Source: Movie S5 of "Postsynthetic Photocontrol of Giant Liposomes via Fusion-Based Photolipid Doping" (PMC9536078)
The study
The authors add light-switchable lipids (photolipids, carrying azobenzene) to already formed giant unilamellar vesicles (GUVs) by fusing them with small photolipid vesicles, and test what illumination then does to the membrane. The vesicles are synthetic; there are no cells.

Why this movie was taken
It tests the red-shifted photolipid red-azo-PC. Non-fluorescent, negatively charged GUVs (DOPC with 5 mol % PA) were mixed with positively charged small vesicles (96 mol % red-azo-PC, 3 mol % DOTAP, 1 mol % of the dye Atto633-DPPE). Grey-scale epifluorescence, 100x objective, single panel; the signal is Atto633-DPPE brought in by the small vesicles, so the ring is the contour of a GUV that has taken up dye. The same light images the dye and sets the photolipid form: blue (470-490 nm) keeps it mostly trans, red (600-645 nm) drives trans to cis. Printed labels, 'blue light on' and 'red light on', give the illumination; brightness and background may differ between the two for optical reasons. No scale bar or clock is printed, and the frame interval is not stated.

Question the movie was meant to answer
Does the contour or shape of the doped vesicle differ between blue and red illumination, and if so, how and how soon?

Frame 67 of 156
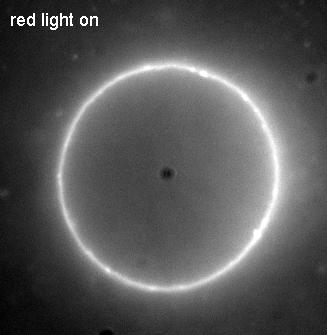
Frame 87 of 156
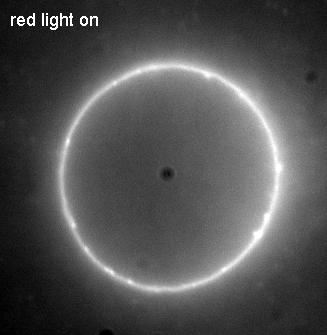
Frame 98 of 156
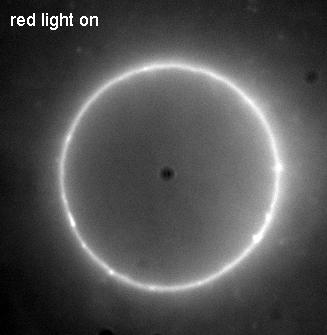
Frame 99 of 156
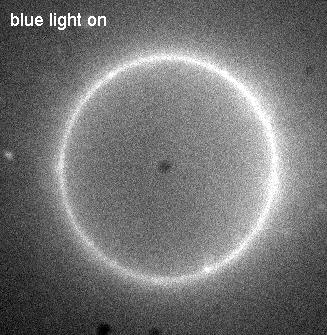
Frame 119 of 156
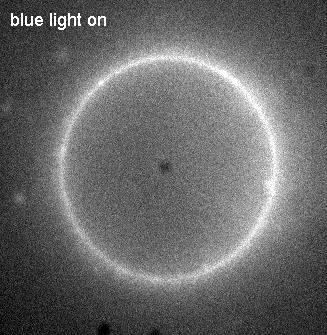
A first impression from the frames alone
Inward-lying dye-rich structures appear after the first red exposure and are seen again under blue, as if the light cycle leaves a residue. Seen: in the first blue phase the spots sit on the ring. From about frame 63 under red, a knob lies inside the contour at the lower right. In the second blue phase, spots still lie just inside the ring on the lower contour and right flank. In the second red phase a projection is inside the lower-right flank. A second, fainter haze, not described in the notes, sits inside the right flank close to the inward spot of 119-120. Inference: some area gained in cis may be folded inward and not fully recovered in trans, so the mean contour is reversible while the membrane's fine structure is not. If red-azo-PC was delivered mainly to the outer leaflet, cis expansion there would favour outward buds, so persistent inward structures would need another source of asymmetry, for example solution asymmetry or flip of lipid. Main weaknesses: the first blue frames are noisy, a pause or refocus probably lies between 98 and 99, and vesicles docked above or below the equator project inside the ring.

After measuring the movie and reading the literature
Dye-rich structures inside a light-cycled vesicle
In one light-switchable synthetic vesicle, two dye-rich structures lie about 1 µm inside the outline after the first red exposure and an unrecorded break, and are seen under both blue and red, but neither was seen to form, so the light cycle cannot be named as the cause.

One giant vesicle doped from outside with red-azo-PC was viewed under blue, red, blue, then red light. The first reader saw dye-rich structures on its inner side after the first red exposure and suggested that the light cycle leaves a residue. That cause cannot be tested here: the moment when the structures appeared was not recorded, and there is no second cycle, z-stack or photolipid-free control.

The structures themselves are real, with corrections. In first blue, averaged frames show nothing inside above 0.12 of ring contrast, although contrast was as good as in second blue. Under first red, a pre-existing ring spot becomes a knob bulging 1-2.5 px inward; saturation exaggerates it, and other inward sites exist from frame 46. The two clear structures are different ones, at the right flank and lower right. Both are there at the first frame of second blue and again in second red, though the flank one fades to borderline late in blue and some fits of the other could be the skirt of a ring spot. The lower-right one becomes sharp within about two frames of red, about 1 µm inside the ring. A particle docked on the sphere at that depth would be about 4.5 µm out of focus, so I infer that it is in the lumen; its drift together with a ring spot suggests attachment. The depth of the flank structure is open.

Of these two structures, none was seen to form. Spot patterns carry over the other two light changes but not 98 to 99, where time, drift, refocusing or rotation went unrecorded. The knob that did turn inward under red is not found in its place afterwards. In one of four other movies, with dazo-PC, an inward spot is present before the first labelled UV exposure.

The paper's text reports only fluctuations. Figure 4B shows the lower-right projection in its red panels, unmentioned, and seems to use the second red phase. Read alone it could suggest a projection made by red light; a fainter signal was probably there under the preceding blue.

Light-made area stored inside vesicles is known: azo-PC vesicles form internal tubes under UV, reversed by blue, but only fluctuate without salt asymmetry. Electroformed anionic vesicles can carry inward buds and tubes without light. A red-made, blue-resistant fold in salt-free sugar would be unexpected, but drift into view or ageing explains this single case at least as well.

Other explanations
Cause of the appearance (exclusive, rough):
1. Already present, moved or rotated into the focal plane in the break: about 45%. For: pattern fully changed at 98|99; C goes in and out of focus at 139-155. Against: nothing comparable inside in 98 recorded frames.
2. Continued pSUV docking, fusion or clumping with time, not light: about 25%. For: free particles outside; the authors suggest dye or pSUV accumulation on the outer surface for dazo-PC. Against: C appears to be on the lumen side.
3. Red-induced inward folding kept in blue: about 15%. For: temporal order; a pre-existing spot bulging inward under red. Against: listed above; azo-PC inward tubes elsewhere are reversed by blue, and salt-free sucrose/glucose azo-PC GUVs only fluctuated.
4. Out-of-plane particles projected inside the ring for both: about 10%. B is 11-14 px long along the ring, so its depth is open and this fits B better than C.
5. Display scaling, chromatic shift, saturation for all: about 5%. Saturation contributes to the red-1 knob; B and C occur under both filters. The rise of C at 139-141 may partly be the change of filter or focus.

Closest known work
Nearest: PMC11187966 (opened, passages). Same: azo-PC GUVs gain area in cis and store it in internal nanotubes. Different: UV, pre-mixed 50% azo-PC, salt outside; blue reverses the tubes; without salt asymmetry only fluctuations. Left as new: at most one red-azo-PC, fusion-doped, salt-free vesicle with inner structures also present under blue, cause unknown.
PMC6081385 (opened, passages): electroformed anionic DOPC-based GUVs with inward buds and tubes; no light.
PMC10625111 (opened, passages): azo-PC area change reversible, outward buds re-adsorbed; externally added azo-PC gives outward tubes.
PMC6096984 (opened, passages): F-azo buds reversible over ten cycles; cites KAON12 exo- and endo-budding as reversible.
PMC9780837 (not opened; search abstract only): photoswitchable GUVs with morphology change and pores.
Six searches found no report of persistent inward structures in such GUVs; a weak negative.

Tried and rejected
Automatic blob counts per phase: not evidence, since blue-2 counts at the low threshold rise outside (10.7 per block) more than inside (8.1), from noise and the out-of-focus neighbour; at the higher threshold they are about equal (4.5 and 4.7). Mean inward shift of red-1 spots (-1.55 px): clipping on the ring moves residual peaks off it. Radius drop of 0.6% as stored membrane: focus could give it. Matching blue-2 structures to red-1 sites: no reliable alignment across 98|99 (best r 0.31 at 19.5 deg). C's position at 139 and 153: fit failed or became too broad.

